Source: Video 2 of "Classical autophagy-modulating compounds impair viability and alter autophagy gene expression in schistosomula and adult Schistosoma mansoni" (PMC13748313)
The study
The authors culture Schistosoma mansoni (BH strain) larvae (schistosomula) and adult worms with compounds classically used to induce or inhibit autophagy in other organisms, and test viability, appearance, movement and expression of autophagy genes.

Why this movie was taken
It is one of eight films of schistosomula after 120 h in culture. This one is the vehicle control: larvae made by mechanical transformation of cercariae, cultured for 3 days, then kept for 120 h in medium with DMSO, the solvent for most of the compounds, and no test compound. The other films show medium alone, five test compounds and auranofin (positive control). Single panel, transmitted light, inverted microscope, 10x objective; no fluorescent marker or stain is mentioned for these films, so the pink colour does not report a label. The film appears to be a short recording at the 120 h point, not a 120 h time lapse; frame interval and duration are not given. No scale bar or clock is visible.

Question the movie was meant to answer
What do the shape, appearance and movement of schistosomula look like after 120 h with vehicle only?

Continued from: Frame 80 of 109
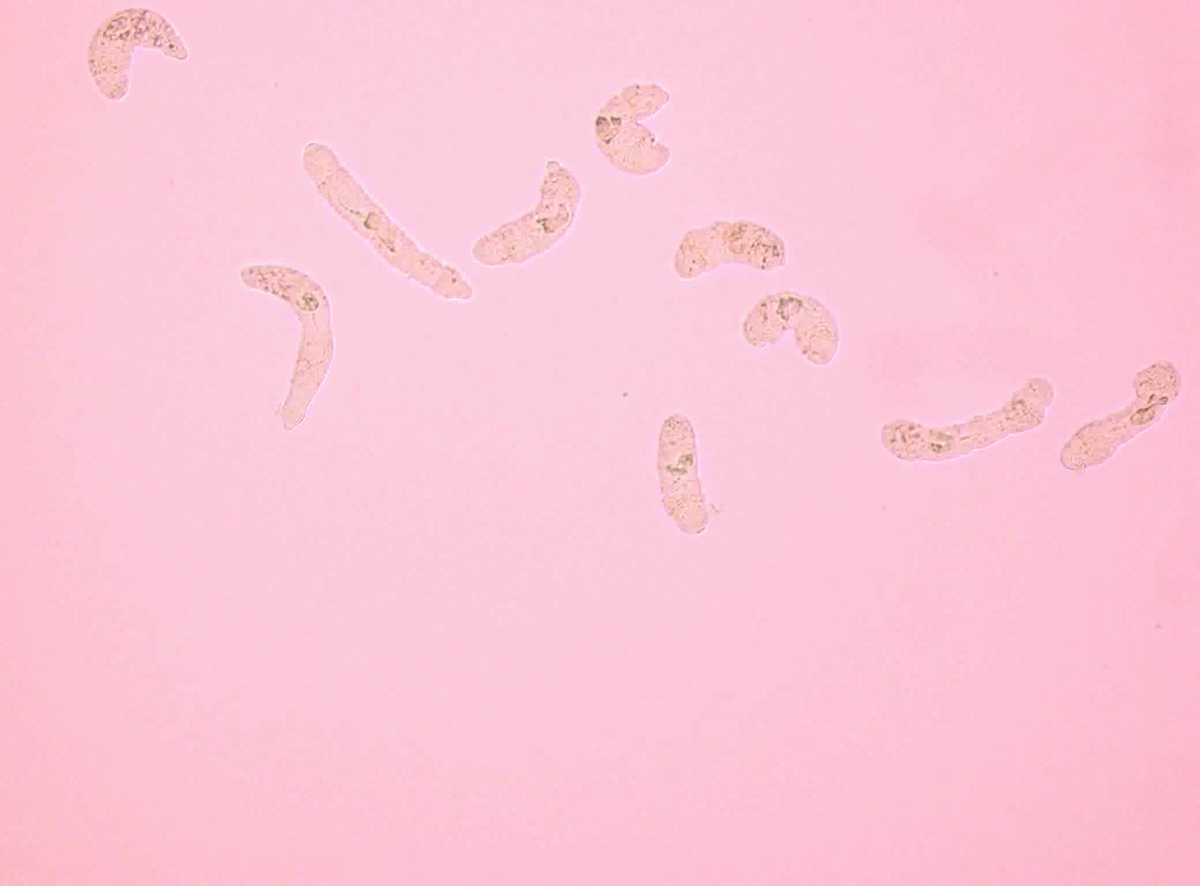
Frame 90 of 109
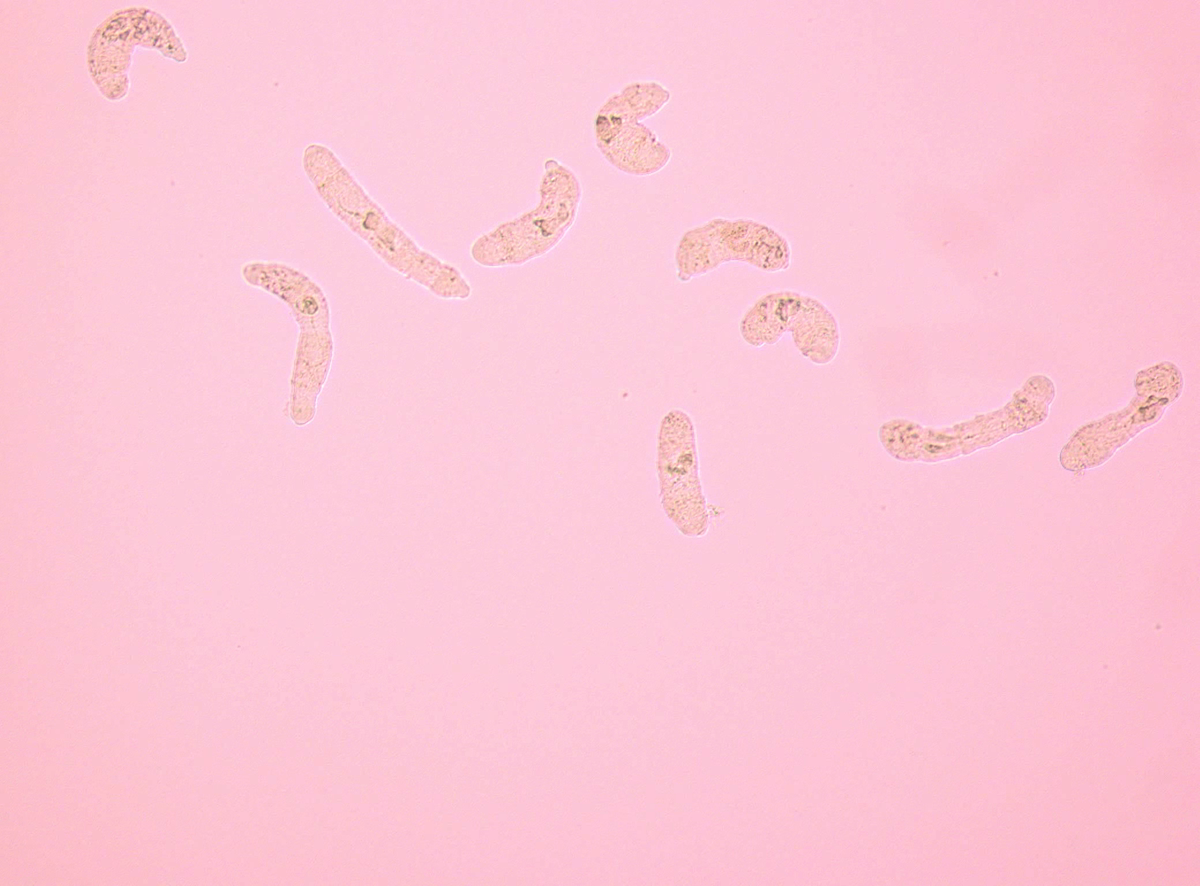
The leftmost schistosomulum has stopped reaching and is partly reversing its strong extension, so its posture remains adjustable. Its slim lower arm thickens and shortens slightly, while the tip swings under the trunk and straightens that arm, mostly before the final frames. Longitudinal muscle probably regains tone as circular muscle relaxes, with stronger pull on one side accounting for the swing. The upper, gut-bearing half and the sharp bend stay nearly fixed, so control is again local.

The arched larva puts out a small nub in the second half of the interval, but at the end opposite the one it drew in earlier. The retracted gut-bearing end stays blunt, so this is a new local movement by the other arm and not that retraction running backward. Circular squeezing at the tip could form it; an everting head organ could too, since the frames do not show which end is the head. The tufted larva's free end creeps out by roughly another 3%, supporting the slow recovery suggested before.

The two larvae farthest right essentially hold their constricted postures; their crisper texture comes from compression refresh, not tegument damage. The vehicle-treated animals still alternate small local movements with long holds, without crawling.

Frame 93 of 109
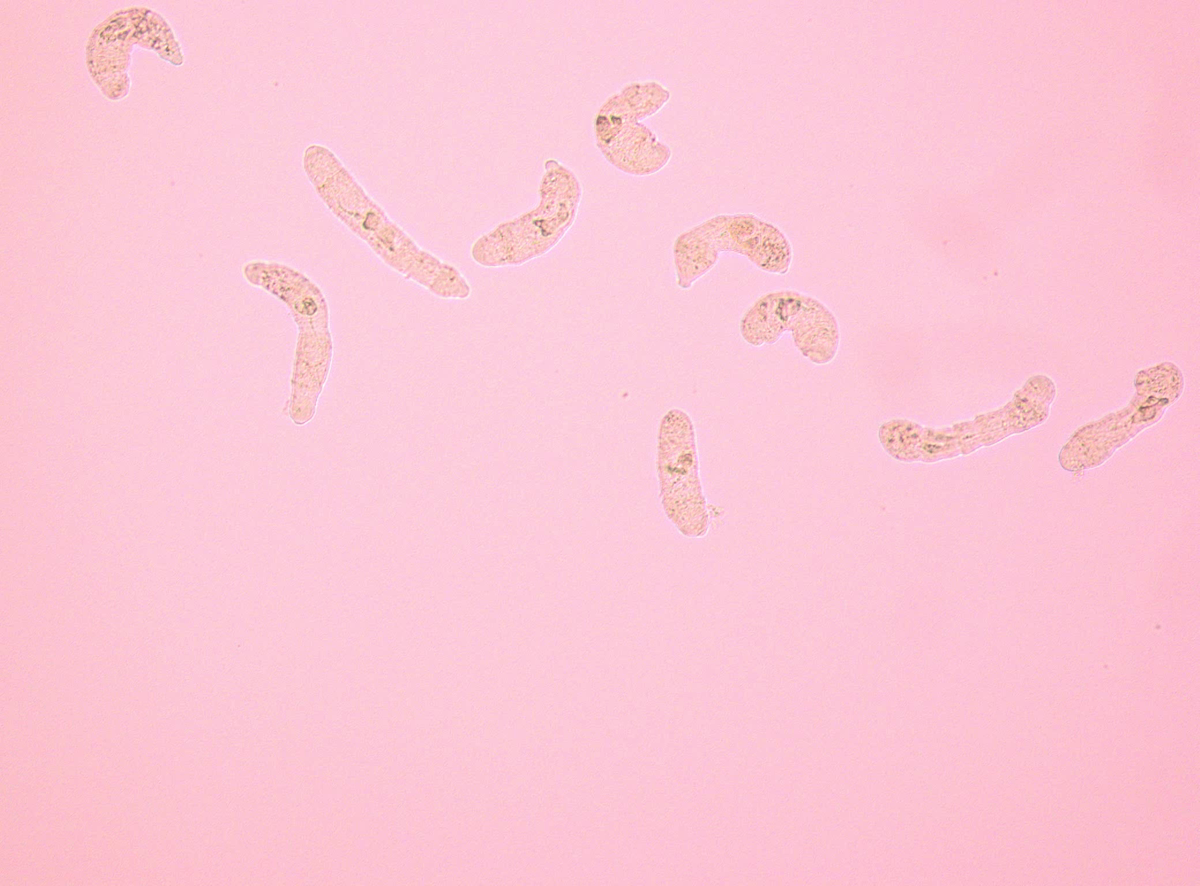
The arched schistosomulum is now clearly extending, and it does so from the arm opposite the one that retracted, so the small nub seen last time marked the start of a new reach. Its nub-bearing arm advances a little in each frame and the animal's midline lengthens by roughly a seventh, which already makes up the length lost when it shortened, while the blunt gut-bearing end stays almost still. The arm tapers toward the nub and the arch becomes deeper, with a sharper inner bend. Circular muscle in that arm probably contracts as longitudinal muscle relaxes, pushing tissue toward the tip, with some inner-side longitudinal tone holding the curve. The bumpy outer margin also smooths as the body lengthens, which supports the earlier idea that the bumps were tegument buckled by shortening, not damage.

The tufted larva's free end may creep out by another 2%, close to the detection limit but in the same direction as before. The leftmost larva holds its partly reversed extension, and the others show little clear change.

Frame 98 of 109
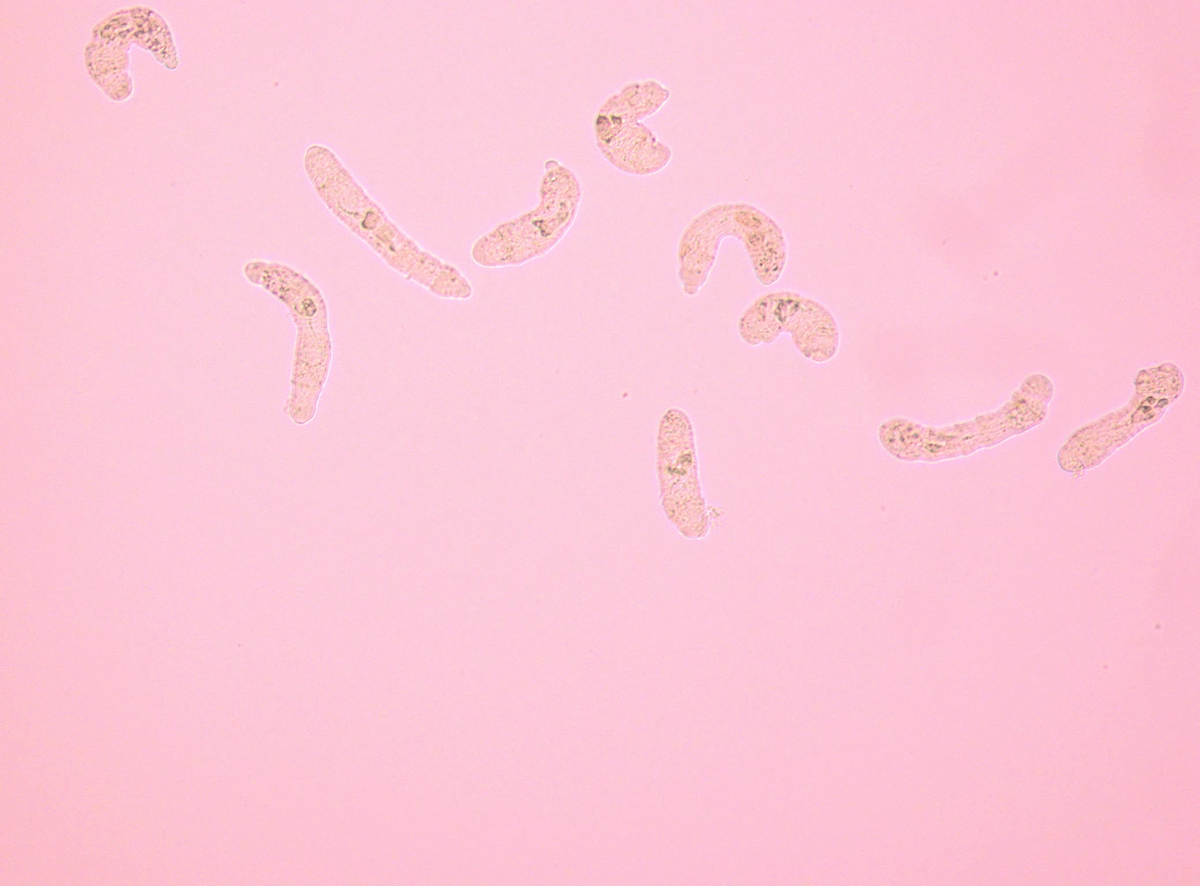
The arched schistosomulum's re-extension now spreads along its whole trunk, so it has moved from a local reach of one arm to coordinated lengthening and bending. Its midline grows by very roughly 15%, in steady steps. The crown of the arch rises and narrows, and the gut-bearing arm, nearly still in the last interval, slims and swings inward until the animal forms a U. Circular muscle probably squeezes the trunk while longitudinal muscle on the outer side relaxes; retained tone on the inner side would turn that lengthening into a deeper bend. Near the end, the pointed nub fills into a small rounded knob, probably as tissue is pushed into it or its circular tone eases. The outer margin stays smooth.

The isolated C-shaped larva closes its arms slightly, consistent with mild inner-side longitudinal contraction. The tufted larva's slow recovery does not visibly advance, and the others mainly hold posture, so the vehicle-treated animals still act independently and without clear crawling.

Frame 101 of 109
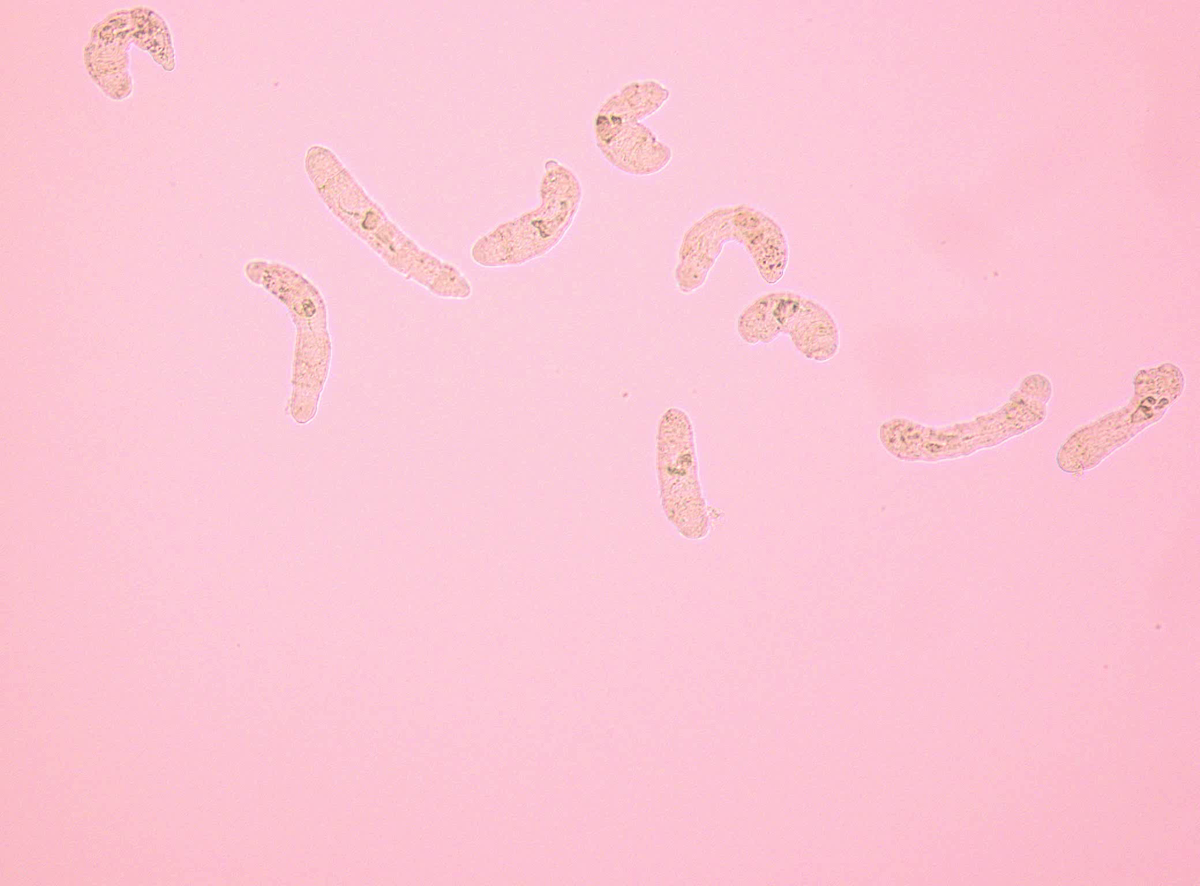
The arched schistosomulum stops lengthening and begins to ease out of its deep U, so its extension has passed its peak. Over these few frames its two arm tips move slightly apart, the crown drops a little, and the shoulder above the nub-bearing arm flattens, making the arch lopsided. The knob merges into a broader, blunt end, as expected if circular muscle there relaxes and tissue flows into the tip. Longitudinal muscle on the outer side probably regains tone, or tone on the inner side eases; either would open the bend. Any loss of length is only a few percent, so this is at most the start of a recoil.

The isolated C-shaped larva keeps bringing its arms together, narrowing the gap between its tips by about another tenth, so its inner-side longitudinal contraction is continuing. The rightmost larva's broad trunk becomes slightly slimmer, consistent with mild circular contraction. The tufted, leftmost and remaining larvae hold their postures, consistent with the slow, individual activity seen throughout this vehicle group.

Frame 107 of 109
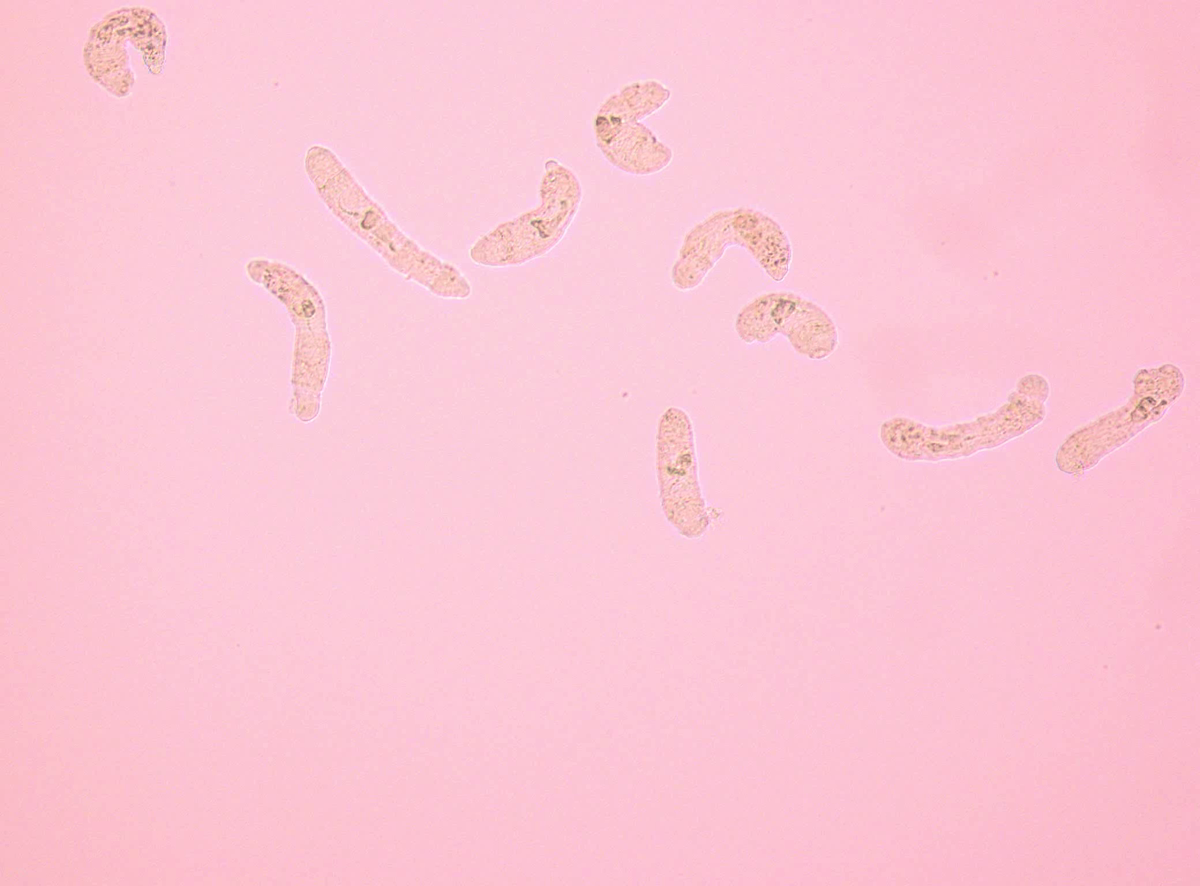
The isolated C-shaped schistosomulum is now clearly closing its fold, so the small movements of the last two intervals were the start of a real contraction. Its gut-bearing arm swings in by roughly a tenth of body length, mostly in the first half of the interval, while the opposite arm and the crown of the curve shift much less. Longitudinal muscle on the inner side of that arm probably shortens, with the outer side yielding. Over much of the film this animal had slowly opened the same fold, so the closing is a reversal of its own slow drift in posture.

Its folded counterpart beside the arched larva does the opposite, spreading its two arms so that the body becomes flatter and its notch shallower, as expected if inner-side tone eases. The arched larva keeps easing out of its U: its arm tips move slightly further apart, its crown drops, and the formerly nub-bearing arm becomes broader, consistent with circular muscle relaxing and outer-side longitudinal tone returning. The rightmost larva's trunk slims a little more, and its waisted neighbour may draw in its rounded end knob by a few percent. The others show little clear change, and outlines remain intact.

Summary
The schistosomula move by muscles working against fluid-rich tissue inside a flexible tegument. Circular contraction lengthens a larva, longitudinal contraction shortens it and one-sided tone bends it; these muscle assignments are inferred from shape. Both muscle layers are known in S. mansoni, and cycles of elongation and contraction carry larvae through lung capillaries [PMC7749135]. Times are frame numbers because no interval is given.

By frame 40, the leftmost larva had contracted from a bent rod to a compact spindle, the stout larva had extended toward its neighbour, and the long larva had lengthened and straightened. The stout larva then partly recoiled (frames 41–48). The arched larva drew in its gut-bearing end by frame 60, then reached out with its opposite end and lengthened into a deep U by frame 98, about a fifth longer than before it shortened, and then eased. The tufted larva shortened by about a quarter (frames 61–70) and recovered only slightly. The leftmost larva lengthened strongly from frame 71 to 80 and then partly reversed. The isolated C-shaped larva slowly opened its fold until about frame 80 and tightened it from about frame 90. The arched larva's folded neighbour gradually opened, and the rightmost larva gradually lengthened and slimmed. Most changes were local, individual and separated by long holds. None clearly crawled.

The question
After 120 h with vehicle, these schistosomula are elongate, stout or folded, with translucent bodies, mostly smooth margins and a distinct dark mid-body region, probably gut (frames 1 and 107). They move by slow, unsynchronised lengthening, shortening and bending, without clear crawling. Frames 1, 40, 60, 80 and 107 show this best. Smooth contractions, a smooth surface and little granularity are what standard scoring counts as viable [PMC6375649].

The movie answers the descriptive question clearly for these ten larvae, although speed and absolute size cannot be given without an interval or scale. In the study's auranofin film the larvae are dark, granular and almost motionless, so the vehicle group is clearly different from poisoned larvae. In the medium-alone film the translucent larvae also lengthen, shorten and bend, and change shape somewhat more over the same number of frames, beside one dark, motionless animal. With one field per condition and unknown intervals, this cannot show whether DMSO slows the larvae slightly; it argues only against gross toxicity.

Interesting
1. The gut-bearing mid-body of the leftmost and tufted larvae stays nearly fixed while their ends move (frames 1, 40, 80). It may adhere to the dish, perhaps by the ventral sucker, or opposing end movements may simply balance. Confidence: moderate for the observation, low for the cause. Test: track landmarks on adhesive and non-adhesive surfaces, or under gentle flow.

2. The leftmost larva returns from its spindle to a similar bend beside the gut (frames 1, 80, 107). This could be a preferred motor posture or a mechanical hinge. Confidence: low, one animal. Test: longer tracking, phalloidin staining of muscle and paralysis with a muscle relaxant.

3. A tuft stays attached to one larva throughout, the rightmost larva carries a wisp, and the leftmost larva shows a fainter one near its lower tip. These could be shed tegument, secretion, leftover tail tissue or debris. Confidence: high for persistence of the tuft, low for identity. Test: lectin or membrane staining and electron microscopy, comparing frequency with medium-only larvae.

4. The arched larva retracts one end and later extends from the other (frames 49, 60, 93, 98), so its two ends can be driven separately. Whether this reflects separate head and tail motor control is unknown because the head end is not identified. Confidence: high for the observation, low for the cause. Test: higher magnification to identify the oral end, with tracking of both tips.

